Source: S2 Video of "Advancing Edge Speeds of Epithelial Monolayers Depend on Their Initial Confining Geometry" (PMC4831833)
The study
The authors grow two epithelial cell lines, MCF7 (human breast cancer) and MDCK (a non-cancer epithelial line), to confluence inside circle, square or cross-shaped PDMS stencils on collagen I coated plastic dishes. They then peel off the stencil, film the cell clusters, and measure cell velocities by particle image velocimetry and cell tracking, to test whether a cell's position within the confining shape matters for its motility.

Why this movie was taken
It is the circle case for untreated MCF7 cells, a boundary without corners, to set beside the square and cross. Single panel, phase contrast, 10X objective, no fluorescent marker; the images are mosaics. The clock at top left (hours:minutes) runs from 00:00, the removal of the stencil, to 48:00. Images were acquired every 10 min; the caption gives 2 h 40 min between movie frames, but the file may hold more distinct images than that implies, so use the printed clock. Scale bar 200 µm. The cyan text is a paper title and author credit.

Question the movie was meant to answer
What does the edge of a circular MCF7 cluster do after the constraint is removed, does it behave the same all around, and does this change over time?

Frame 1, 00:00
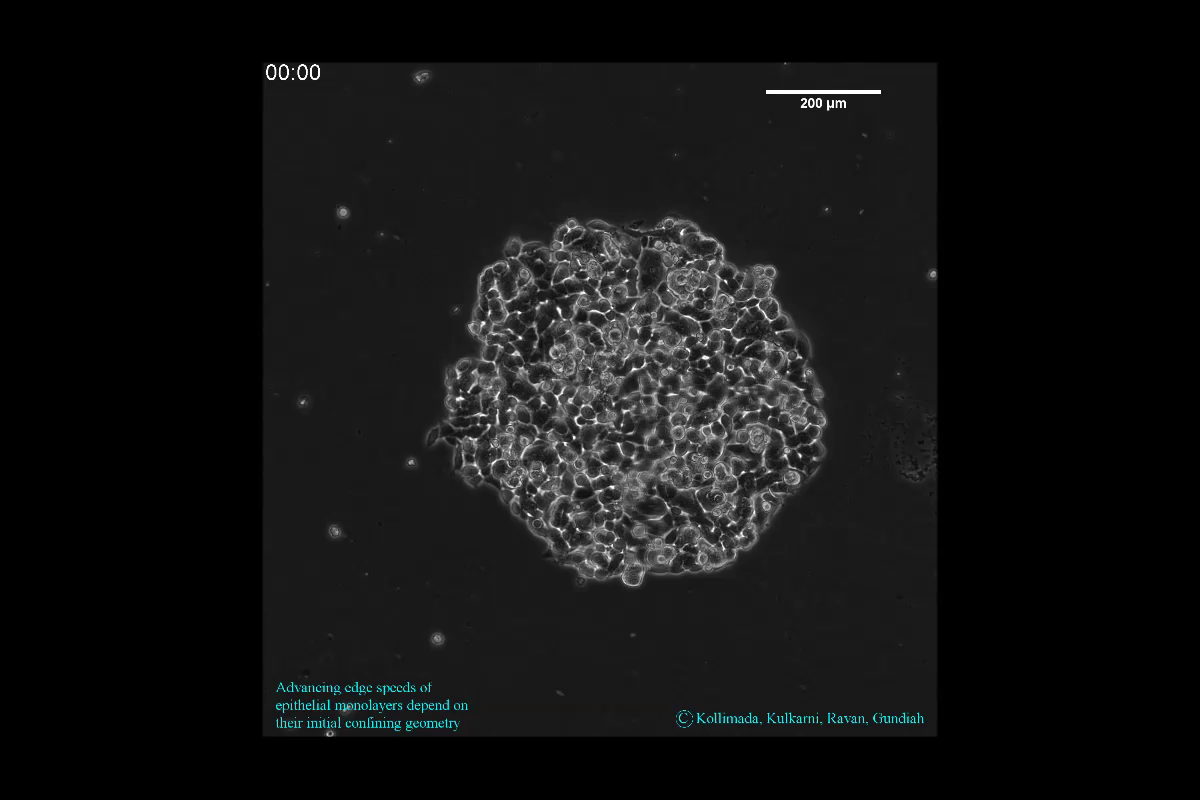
MCF7 cells are luminal breast cancer cells that keep much of their epithelial character. In other work they hold together through E-cadherin junctions tied to actin, and grip collagen I mainly through integrins such as α2β1. A sheet like this can expand in two ways: rim cells extend Rac- and Arp2/3-driven lamellipodia and pull on the neighbours behind them, while crowding and division push from inside. Removing the stencil suddenly gives the rim cells free collagen. Because a circle has no corners, any unevenness in the advance should come from the cells themselves or from irregularities in the starting edge.

At release the colony, about 650 µm across, is confluent and crowded. Small polygonal cells meet along phase-bright borders, and many rounded, refractile cells sit in or on the layer; these could be mitotic, dying or loosely attached, and one image cannot separate them. Most rim cells are compact, with no broad lamellipodia visible, so the edge still largely reflects the mould. It is not a perfect circle, though: the upper and left margins are lobed and notched, and an elongated cell already projects on the left, whereas the lower margin is smoother. The surrounding collagen holds only scattered round cells or debris, leaving room in every direction.

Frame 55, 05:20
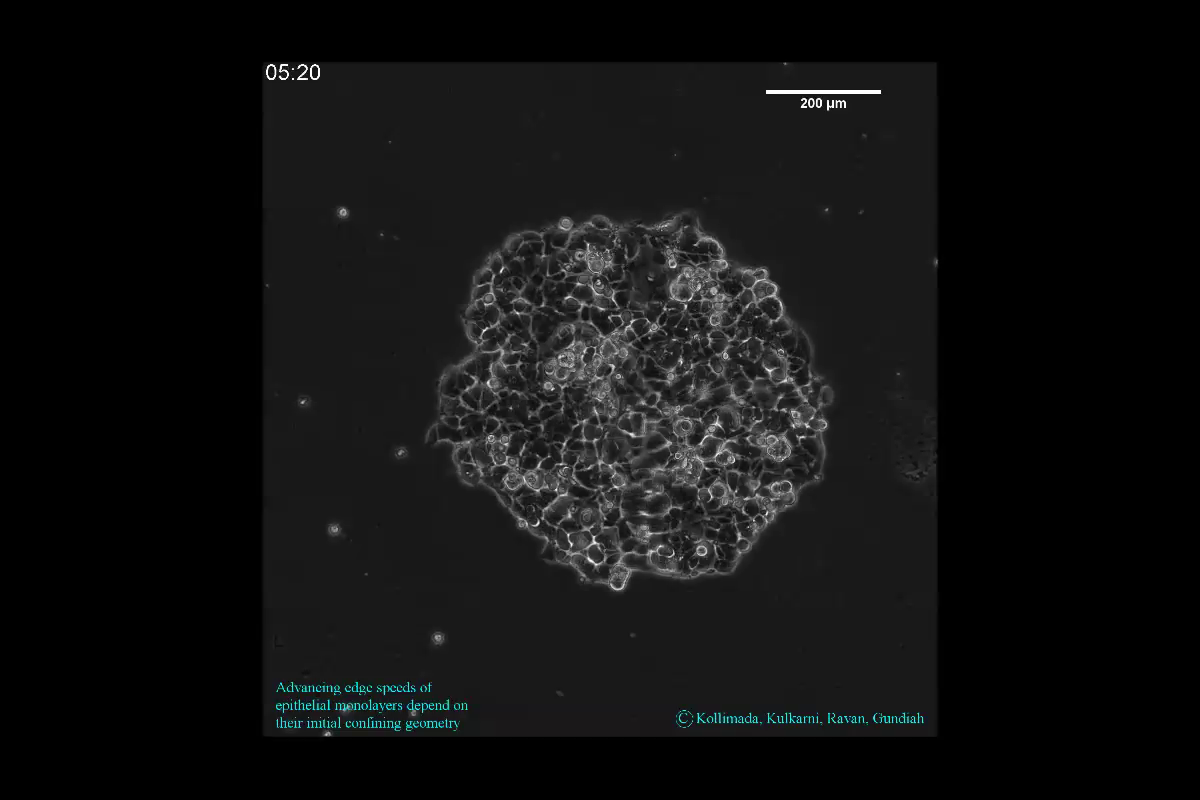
The colony is relaxing from its crowded state more than it is migrating. Across the layer, cells flatten and spread: borders that were thick and phase-bright are now thinner, outlining broader, darker polygons, already partly so by 02:40. Cells held at high density probably spread once the rim can give way, though recovery from peeling off the stencil could contribute. (Smeared cells low in the centre may be a mosaic-stitching effect.)

The rim has gained only about 5 µm on average, about 1 µm/h, reaching roughly 10–15 µm at the upper left, where cells have filled small notches and joined lobes into a smoother front; the deeper left notch persists. The left lobe and the lower flanks have barely moved. Neighbours advance together without scattering, consistent with intact cell–cell adhesion. In other epithelia, cells on convex edges can extend lamellipodia within half an hour of stencil removal (PMC12527913), so a lag of hours here probably means that outward pull builds up slowly while crowded cells first flatten.

Scattered refractile cells are fewer, and many now sit in clumps on the sheet, suggesting that some are loosely attached or extruded, while others may have respread.

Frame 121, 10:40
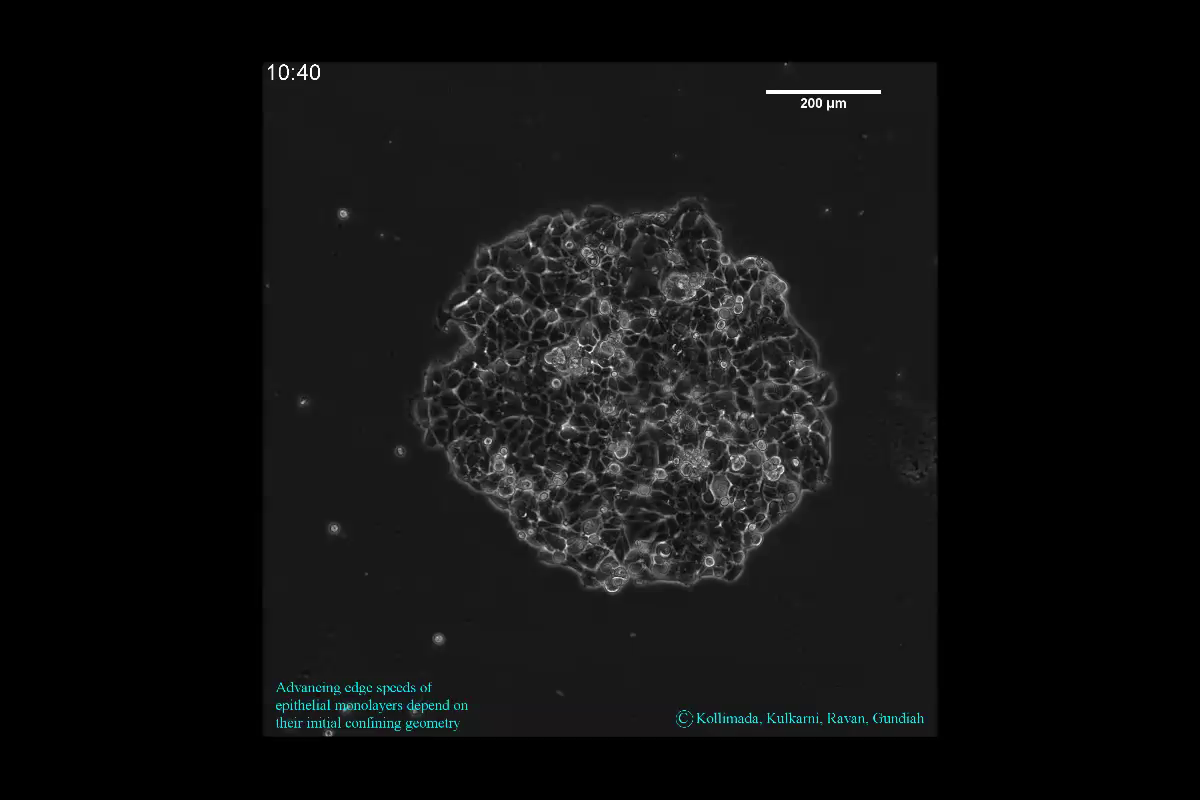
The rim has moved from spreading to outward advance, but unevenly. Cells on the left and upper left have gained roughly 30–50 µm since 05:20, well above their earlier pace, and cells at the top form a lobe about 25 µm farther out. Cells along the lower rim and right flank have gained only about 5–20 µm. With no corners, this bias probably reflects local differences in traction, cell density or the irregular starting edge.

The left notch has deepened because cells on both sides advanced while its base hardly moved. A contractile actin cable, which in other epithelia can draw concave edges closed, is therefore not closing it yet. Beside it, a stretched, phase-bright cell or border suggests tension as the lobe pulls forward.

Rim cells remain joined to the sheet, and interior borders have thinned further, consistent with continued flattening. Refractile clumps persist on top, so many of those cells have not reintegrated. Division may add area, but these frames cannot separate it from spreading.

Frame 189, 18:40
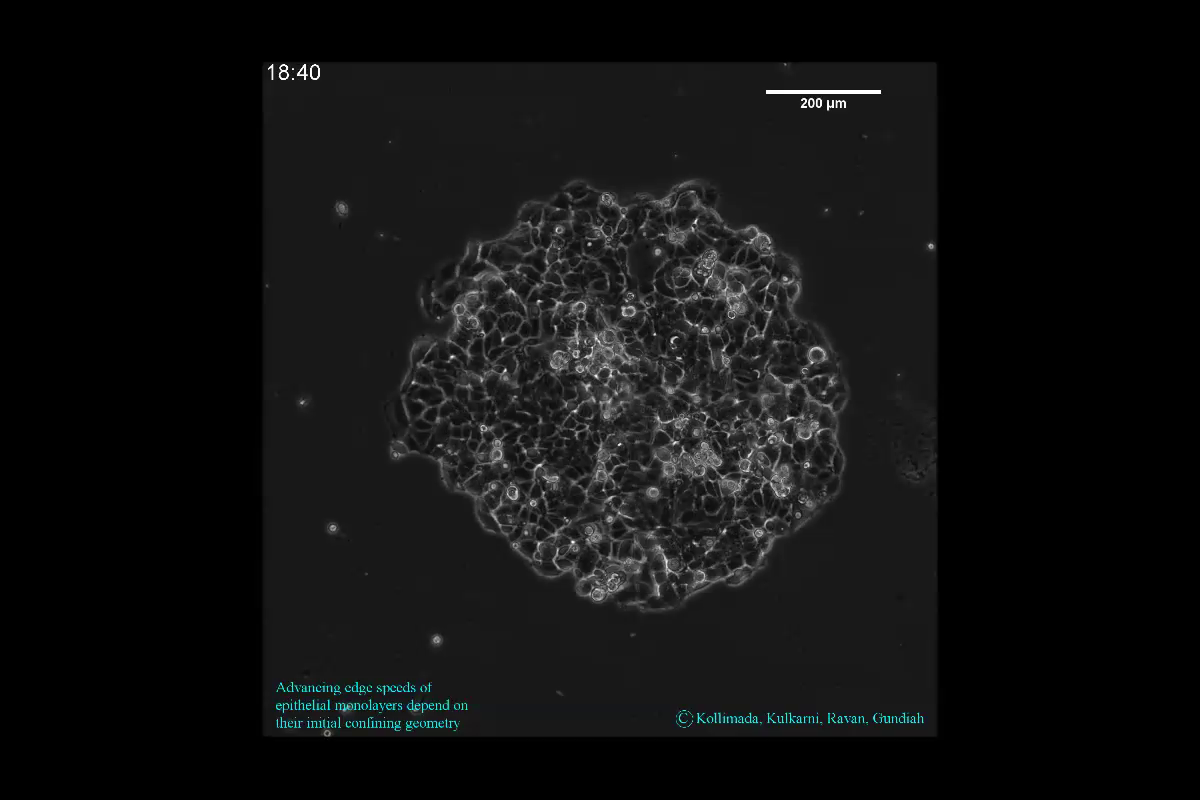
The advance now involves the whole rim, and the early left-sided bias is weakening because the other fronts have sped up. Cells along the lower rim and lower flanks have moved out about 25–30 µm in eight hours, clearly faster than before; the top and upper-right rim gained about 30–35 µm and the right flank about 20 µm. The left lobes still gained most, about 45 µm, holding roughly 5–6 µm/h. The lagging cells have probably now polarised and begun pulling, rather than being permanently less motile.

The left notch has narrowed to roughly half its width and its base has moved outward, while the dip between the top lobes has moved out with them but not closed. Crawling from the base, spreading flanks or a contractile actin cable could each fill a notch; phase contrast cannot separate them.

Left and upper-left rim cells are larger and more stretched than the small cells deeper in, suggesting that rim traction spreads the outer rows first. The left front has also reached a formerly isolated round cell, without shedding cells of its own.

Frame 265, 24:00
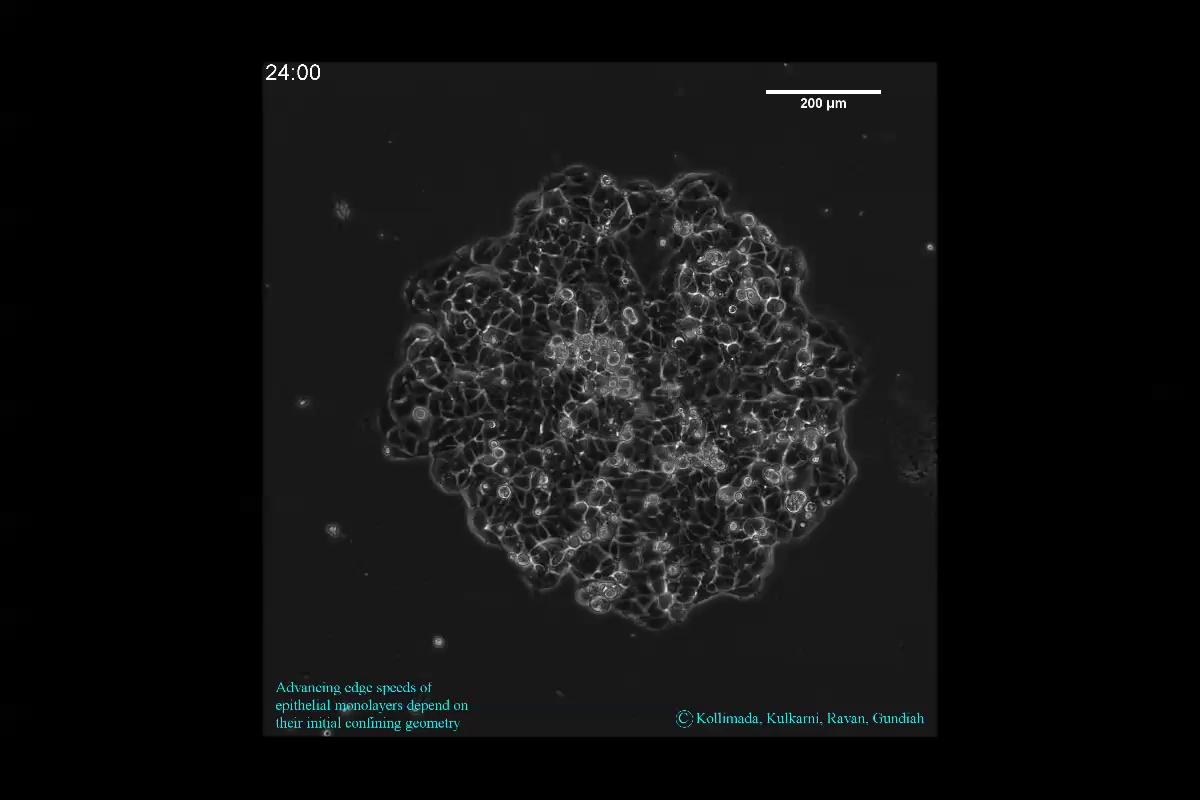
The whole rim is now advancing at a similar pace, but cells move out in groups, so the circle is becoming scalloped. Since 18:40, the top, bottom, right and left-hand fronts have each gained roughly 20–30 µm, about 4–5 µm/h, while the shoulder between the upper-left and top lobes gained less than 10 µm. The early left bias has therefore largely gone. The lower and right margins, smoother before, now carry rounded lobes separated by notches. Probably some rim groups pull harder and drag attached neighbours; local crowding could also push them out.

The left notch keeps filling, but a shallow dip still separates the two top lobes. Behind it, a dark, featureless patch that has lain there since release has widened into a wedge; this could be a very flat cell or a small gap opening under tension. A small bright body rides on it.

The sheet sheds no cells. Central refractile clumps persist, and one bright pair remains rounded throughout, too long for ordinary cytokinesis, so it is probably loosely attached rather than dividing.

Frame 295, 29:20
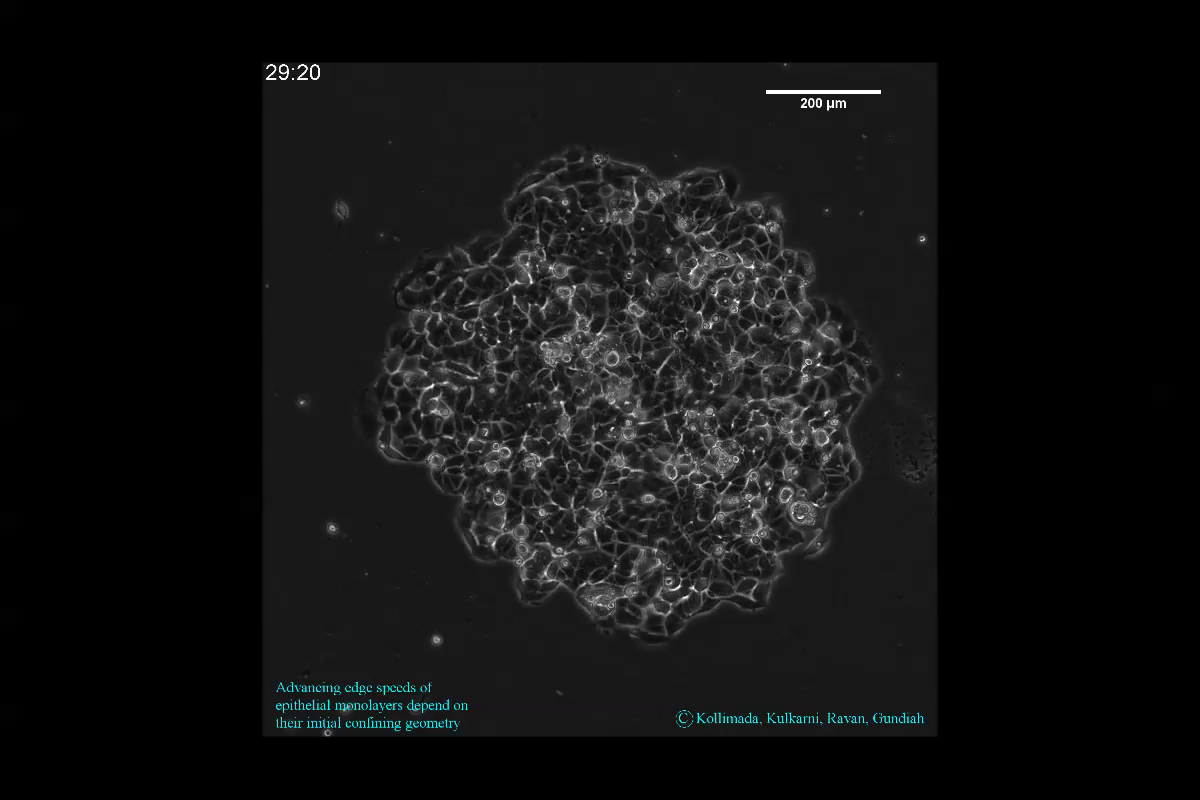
The colony keeps expanding as a joined sheet at roughly the same pace. The top, bottom and far right fronts each gained about 20–30 µm (4–5 µm/h), the upper-left about 20 µm, and the main left and lower-right margins only about 5–15 µm. Lobes therefore still lead and stall in turn. The top lobe has overtaken its left neighbour, sharpening the notch between them, while the older left notch has shallowed further. A faint fringe beyond the left cells may be a thin lamella; a halo is possible.

The dark wedge behind the top lobes has shrunk as clearly outlined cells filled its margins, but a smaller dark area still carries the same bright body. It is therefore not a growing tear, whether it is a very flat cell or a small gap. Neighbours probably moved in, or a flat cell became more compact.

A round cell near the top edge travelled out with the front, and a large refractile body inside the lower-right rim shifted about 20 µm outward, so movement extends behind the outermost row. The central clump has partly broken up, but the bright pair remains rounded. At the lower right, an elongated cell now projects without clearly detaching.

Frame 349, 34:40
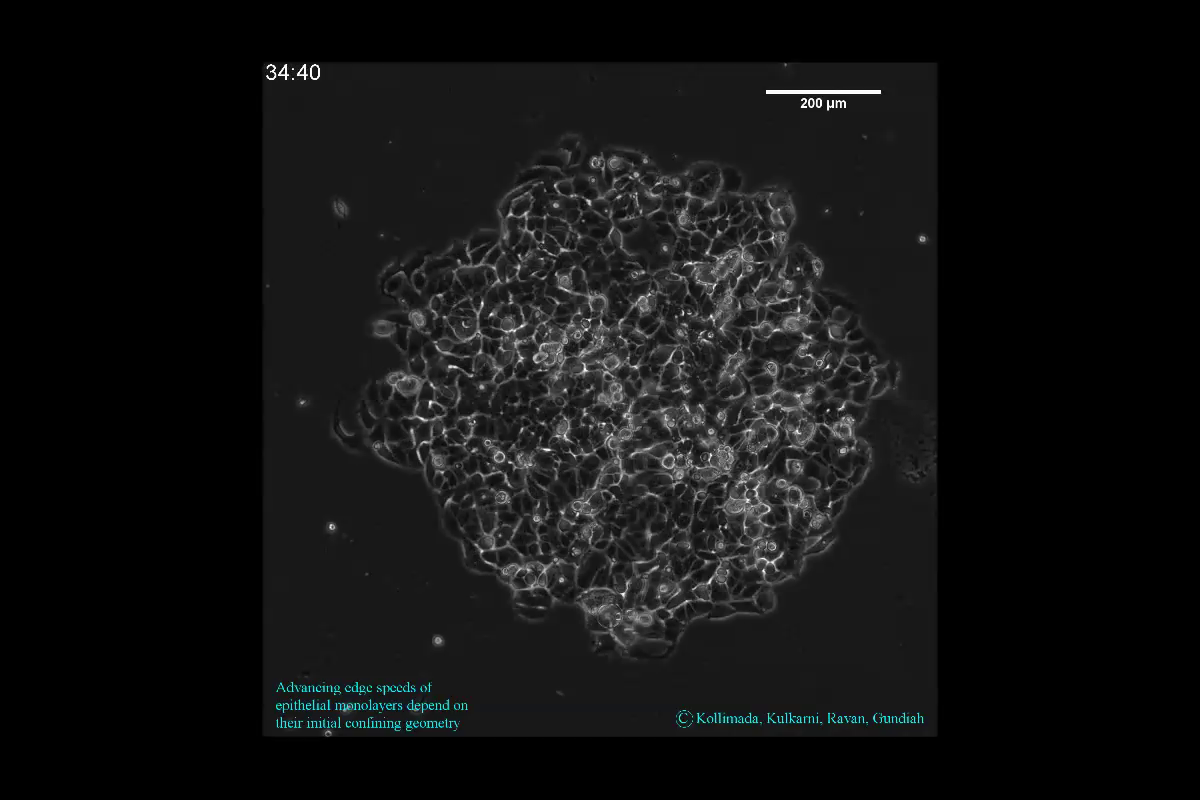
The rim is still expanding collectively, but the left margin shows that it can also lose ground. There, the left lobe's leading edge moved out about 40 µm, and crescent-shaped cells now occupy the area of the faint fringe noted at 29:20, supporting a real lamella. Just above, the edge pulled inward by roughly 30–40 µm, mostly after 32:00, opening a deep notch bordered by rounded, phase-bright cells. Probably, diverging lobes overloaded weakly attached cells, which lost grip and recoiled; mitotic rounding could have weakened the spot, though no division is visible.

Elsewhere the bottom gained about 30 µm (5–6 µm/h) and the top and far right about 15–20 µm (3–4 µm/h), while the lower-right corner gained little. A notch still separates the top lobes, and the projecting lower-right cell now lies along the advancing edge.

A refractile clump right of centre has hardly moved, suggesting that displacement is concentrated toward the rim. The dark patch behind the top lobes is still there, with the same bright body on it; a very flat cell or a gap remains possible.

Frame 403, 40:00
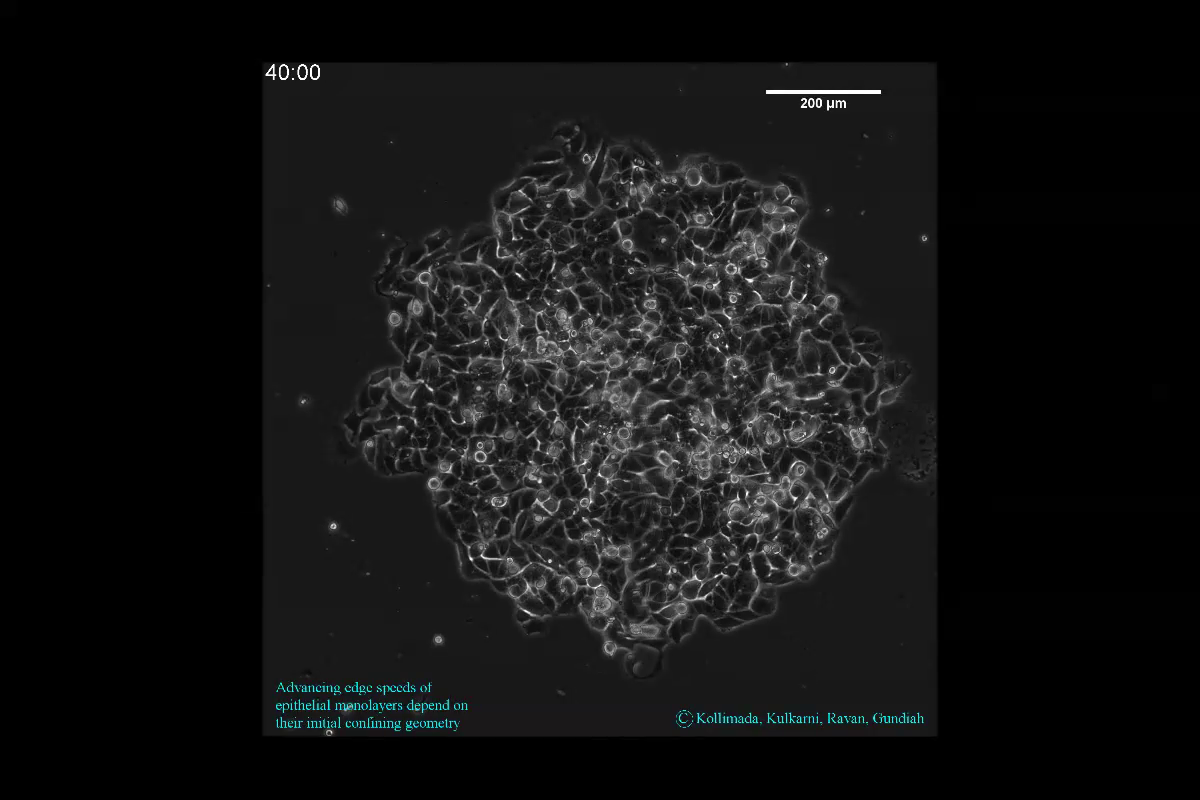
The colony is still expanding as a joined sheet, but it has slowed, and rim groups now give ground as well as gain it. The average advance has fallen to about 2.5 µm/h, from 3–4 before, although the top, upper-right and far-right fronts still moved out about 15–25 µm. The left lobe, which led last time, pulled back about 15 µm, mostly by 37:20, as rim cells there rounded up and only a faint fringe stayed ahead of them, so its crescent-shaped lamellae were not stably held. Probably their adhesions failed to mature against contractile pull from the attached cells behind; rounding for division could also have drawn them in.

The bottom lobe's tip gained about 35 µm but narrowed to roughly one cell, while a projection beside it retracted; a rounded cell sits there now. The deep left notch persists but has narrowed, and an upper-right notch has filled.

Several rim cells are rounded and bright, possibly mitotic or losing grip; no division is resolved. Inside, refractile clumps have loosened or faded, perhaps through spreading or detachment, though focus may contribute. The dark patch behind the top lobes persists without clearly widening, which argues against a growing tear.

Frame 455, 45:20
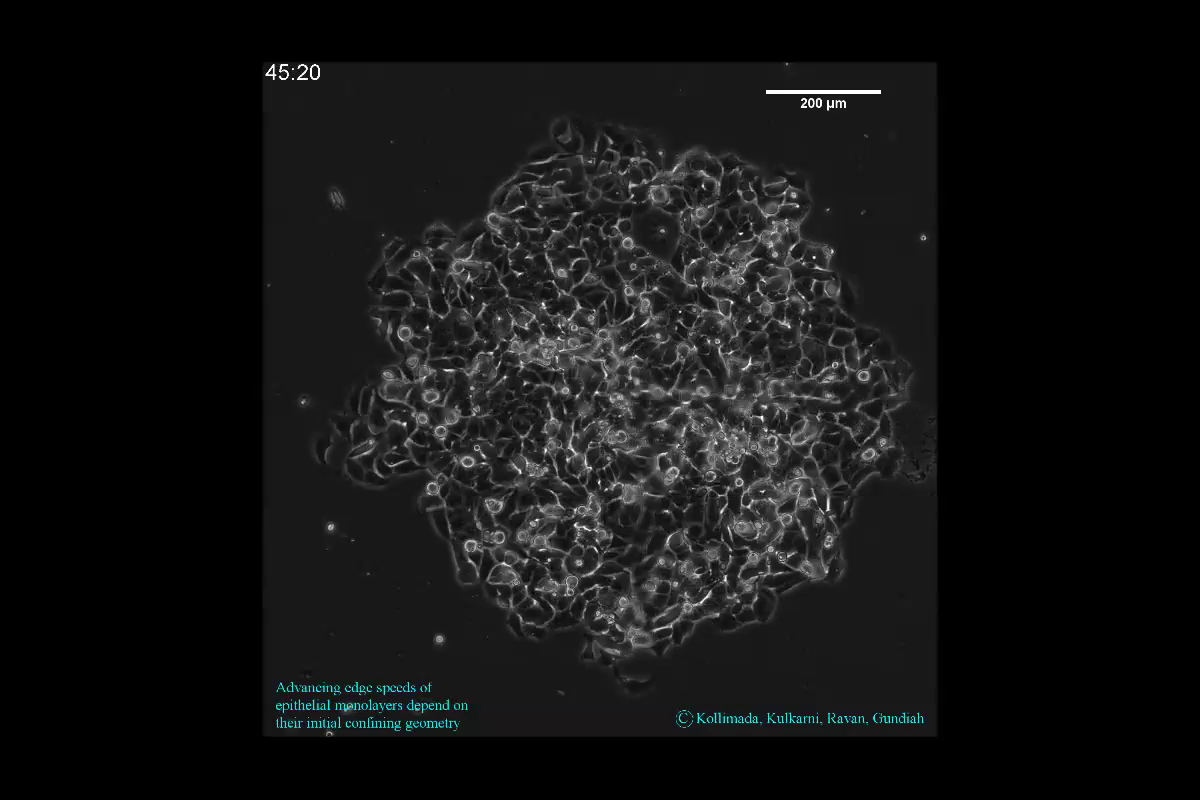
The colony is still expanding together, but the rim is now a patchwork of advancing, stalled and retracting groups. The left lobe, which had pulled back by 40:00, re-extended about 50 µm, mostly by 42:40, as crescent-shaped cells spread at its front. Its earlier loss was therefore reversible, probably reflecting repeated lamellipodial protrusion and adhesion failure. In the deep notch above, rim cells advanced past a rounded cell, making the notch shallower.

The top gained only about 10–15 µm and the far right about 5 µm, while parts of the lower-right rim gained roughly 20–30 µm. At the bottom, the tip cell has crept outward but now seems barely connected to the sheet. Pulling against neighbours that held back may have strained its junctions, though a thin lamella could still join them.

Behind the top lobes, a narrow wedge has closed, while the larger dark patch beside it is now sharply outlined. It still carries the same bright body and moves outward with its neighbours, so a very flat cell now seems more likely than a gap over bare collagen. Persistent central clumps suggest incomplete reintegration.

